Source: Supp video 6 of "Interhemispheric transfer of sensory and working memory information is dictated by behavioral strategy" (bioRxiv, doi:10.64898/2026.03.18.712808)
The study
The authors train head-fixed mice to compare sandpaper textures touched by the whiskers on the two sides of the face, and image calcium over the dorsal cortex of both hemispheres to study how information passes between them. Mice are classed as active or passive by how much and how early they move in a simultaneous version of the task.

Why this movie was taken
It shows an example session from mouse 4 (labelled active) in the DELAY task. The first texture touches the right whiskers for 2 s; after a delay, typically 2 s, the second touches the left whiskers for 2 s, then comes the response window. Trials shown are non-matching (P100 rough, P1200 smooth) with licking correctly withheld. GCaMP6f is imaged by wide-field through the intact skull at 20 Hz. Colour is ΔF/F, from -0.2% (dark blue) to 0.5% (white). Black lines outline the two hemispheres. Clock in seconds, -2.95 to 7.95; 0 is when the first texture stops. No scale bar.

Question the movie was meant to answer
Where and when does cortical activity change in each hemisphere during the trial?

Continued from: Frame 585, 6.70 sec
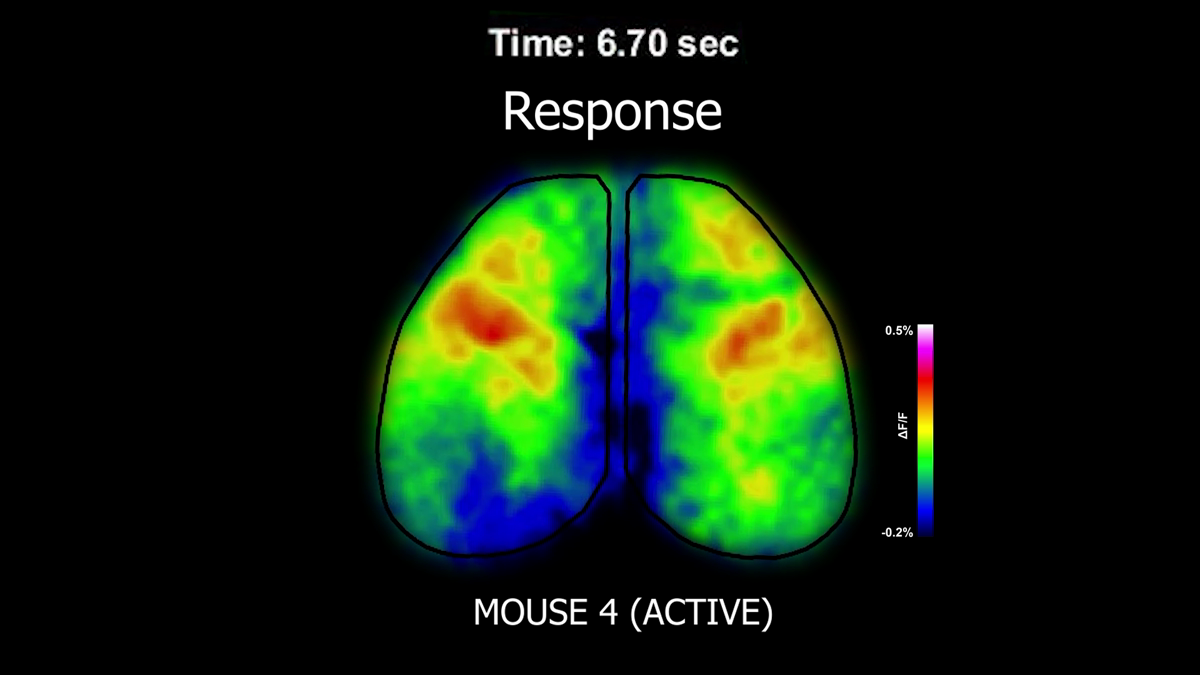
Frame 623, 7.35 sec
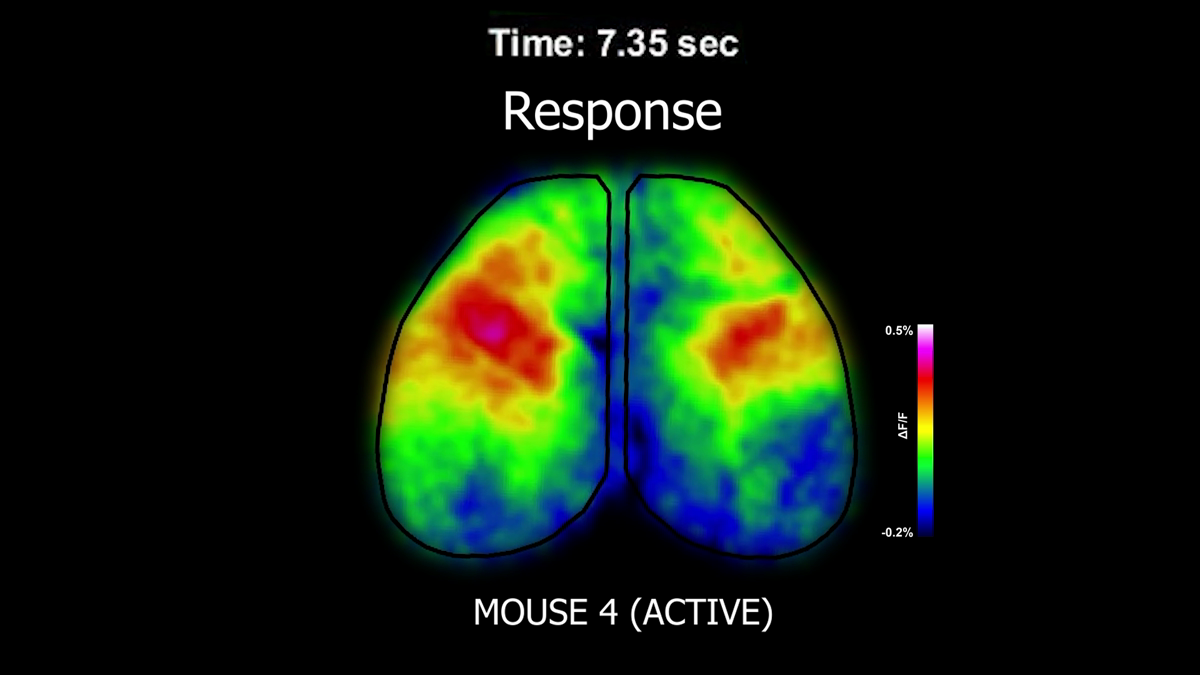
Sensorimotor cortex rises again in the response window, on top of limb and trunk activity that never fully subsided, while right posterior cortex drops out. Until about 7.05 sec the left limb or trunk patch stays near 0.3% ΔF/F and the right sensorimotor focus shrinks slightly, near 0.25%. After 7.10 sec both climb, to about 0.35% or more and 0.3%. Barrel territories on both sides and frontal cortex gain a similar 0.05–0.1% from lower levels, so the drive is shared rather than confined to limb areas. Postural or limb movement with its sensory feedback, whisking or arousal would fit, though none is visible here; in the study's separate body-camera movie of an active mouse the trunk is mostly still this late, so movement cannot be assumed.

Right posterior lateral cortex falls from near or above baseline to about -0.1% by 7.05 sec, then only partly joins the rise, while its left counterpart recovers to baseline or slightly above. The brief visual, parietal or whisker drive there has probably ended. Because this trough follows local activation by under a second, developing hyperaemia could deepen it, but reduced activity could too.

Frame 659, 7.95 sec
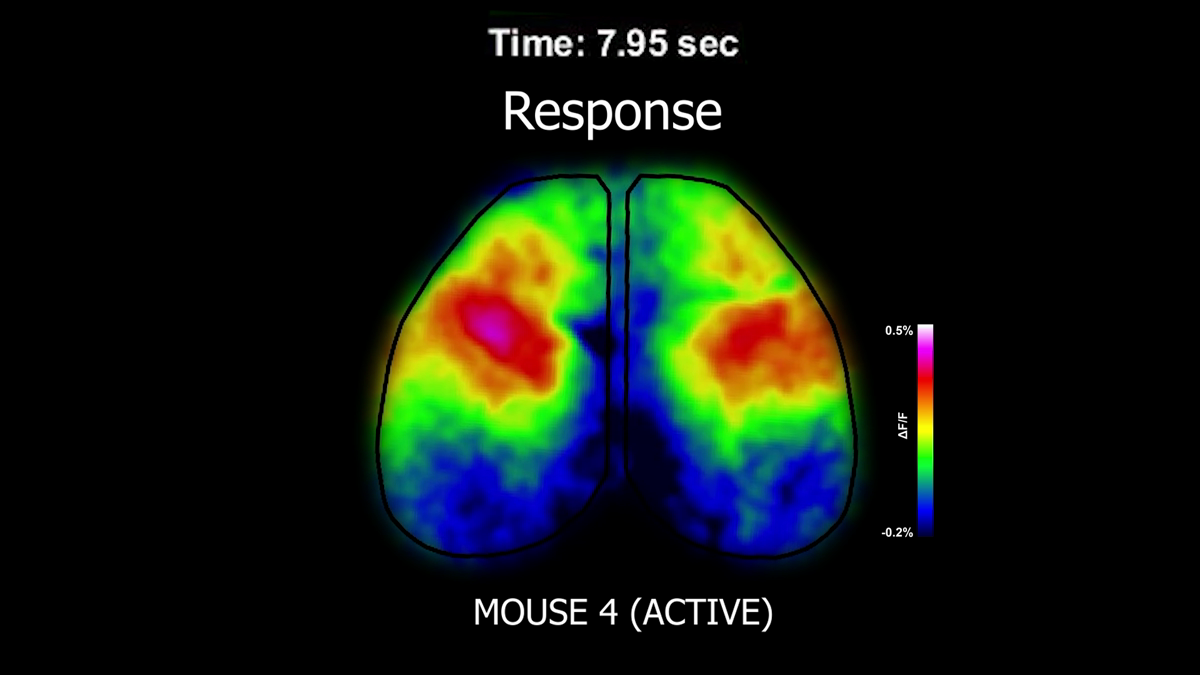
Limb and trunk somatosensory cortex stays active as the movie ends, while posterior cortex on both sides drops out, so the hemispheres are now divided more front to back than left to right. Both sensorimotor areas dip together, mainly between 7.55 and 7.65 sec, then recover: the left patch returns to about 0.4% ΔF/F and the right focus to slightly above 0.3%, extending laterally. Frontal areas, probably motor, change little. Continuing posture or limb movement with sensory feedback would fit, though neither is visible.

Posterior cortex falls during the same dip but does not rebound. Left posterior lateral cortex goes from about 0–0.05% to -0.1%, undoing its recent recovery, and medial strips, probably retrosplenial, reach the scale's bottom. So sharp a step suggests reduced neural activity; hyperaemia after the response burst could hold the signal down. Activity has not returned to its pre-touch level, and the withheld lick has no distinct signature here.

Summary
Whisker input crosses in the brainstem and reaches the opposite barrel cortex through the thalamus, while motor, callosal and arousal inputs can recruit both hemispheres. GCaMP6f reports pooled calcium, with possible blood absorption. Both hemispheres rose briefly around -1.65 sec and again from about -0.95 sec, before the first texture stopped. Left barrel cortex, opposite the right whiskers, formed a distinct patch by -0.10 sec and topped the scale at 0.15–0.20 sec; matching right cortex followed by roughly 0.05–0.15 s. The left patch was near baseline by 1.00 sec and about -0.1% by 1.55 sec, while the right lasted. Activity on both sides rebounded near 2 sec, then climbed through the delay. Most frontal, medial and sensorimotor areas exceeded the scale at 3.50–3.85 sec, before falling as the left texture arrived. During the second touch left barrel cortex held about 0.3% while the right hemisphere sank, posteriorly below baseline by 5.25–5.70 sec. Another bilateral burst peaked near 6.30–6.35 sec. Limb and trunk cortex, by probable location, then stayed active to 7.95 sec while posterior cortex dropped.

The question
The movie answers this partly. It clearly shows when each hemisphere changes and roughly where. The left leads around first touch, with medial frontal and barrel patches at 0.05 sec, and the right barrel territory follows; the right is stronger at 1.00 sec and through the delay, as at 2.80 sec. Both saturate around 3.50–3.85 sec, hiding true peaks. The left is higher from about 4.85 to 5.70 sec, and by 7.95 sec the main contrast is front to back. The right barrel response to second touch cannot be separated from the surge. Without area borders, movement records or blood correction visible here, the changes cannot be assigned to touch, memory or callosal transfer.

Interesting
In both touches, the barrel territory opposite the touched whiskers lost its signal while the one on the same side kept it: the right after the first texture, the left (about 0.3% near 4.95 sec) during the second. The contrast is clear; the cause is uncertain. Callosal transfer could sustain the ipsilateral side, while adaptation, inhibition or absorbing blood could lower the other. Swapping which side is touched first, silencing one barrel cortex, and blood-corrected imaging would test it.

The bilateral surge began before the second texture arrived, as one did before the first. I am fairly confident it includes anticipation or movement rather than touch alone: in the study's separate body-camera movie of an active mouse, the body moves and the second panel approaches during the delay, and the passive mouse's example map lacks so broad a surge. Those are other sessions, so simultaneous whisker and body video, varied delays, and trials with the texture omitted are needed.

Posterior cortex sank along vessel-like branches, on the left after first touch and the right during second touch, though both sides dipped after the surge and the left was also low later. Absorbing blood probably contributes, with moderate confidence; suppression remains possible. Interleaved calcium-independent illumination or GFP control mice would separate blood from calcium, and electrophysiology would test suppression.

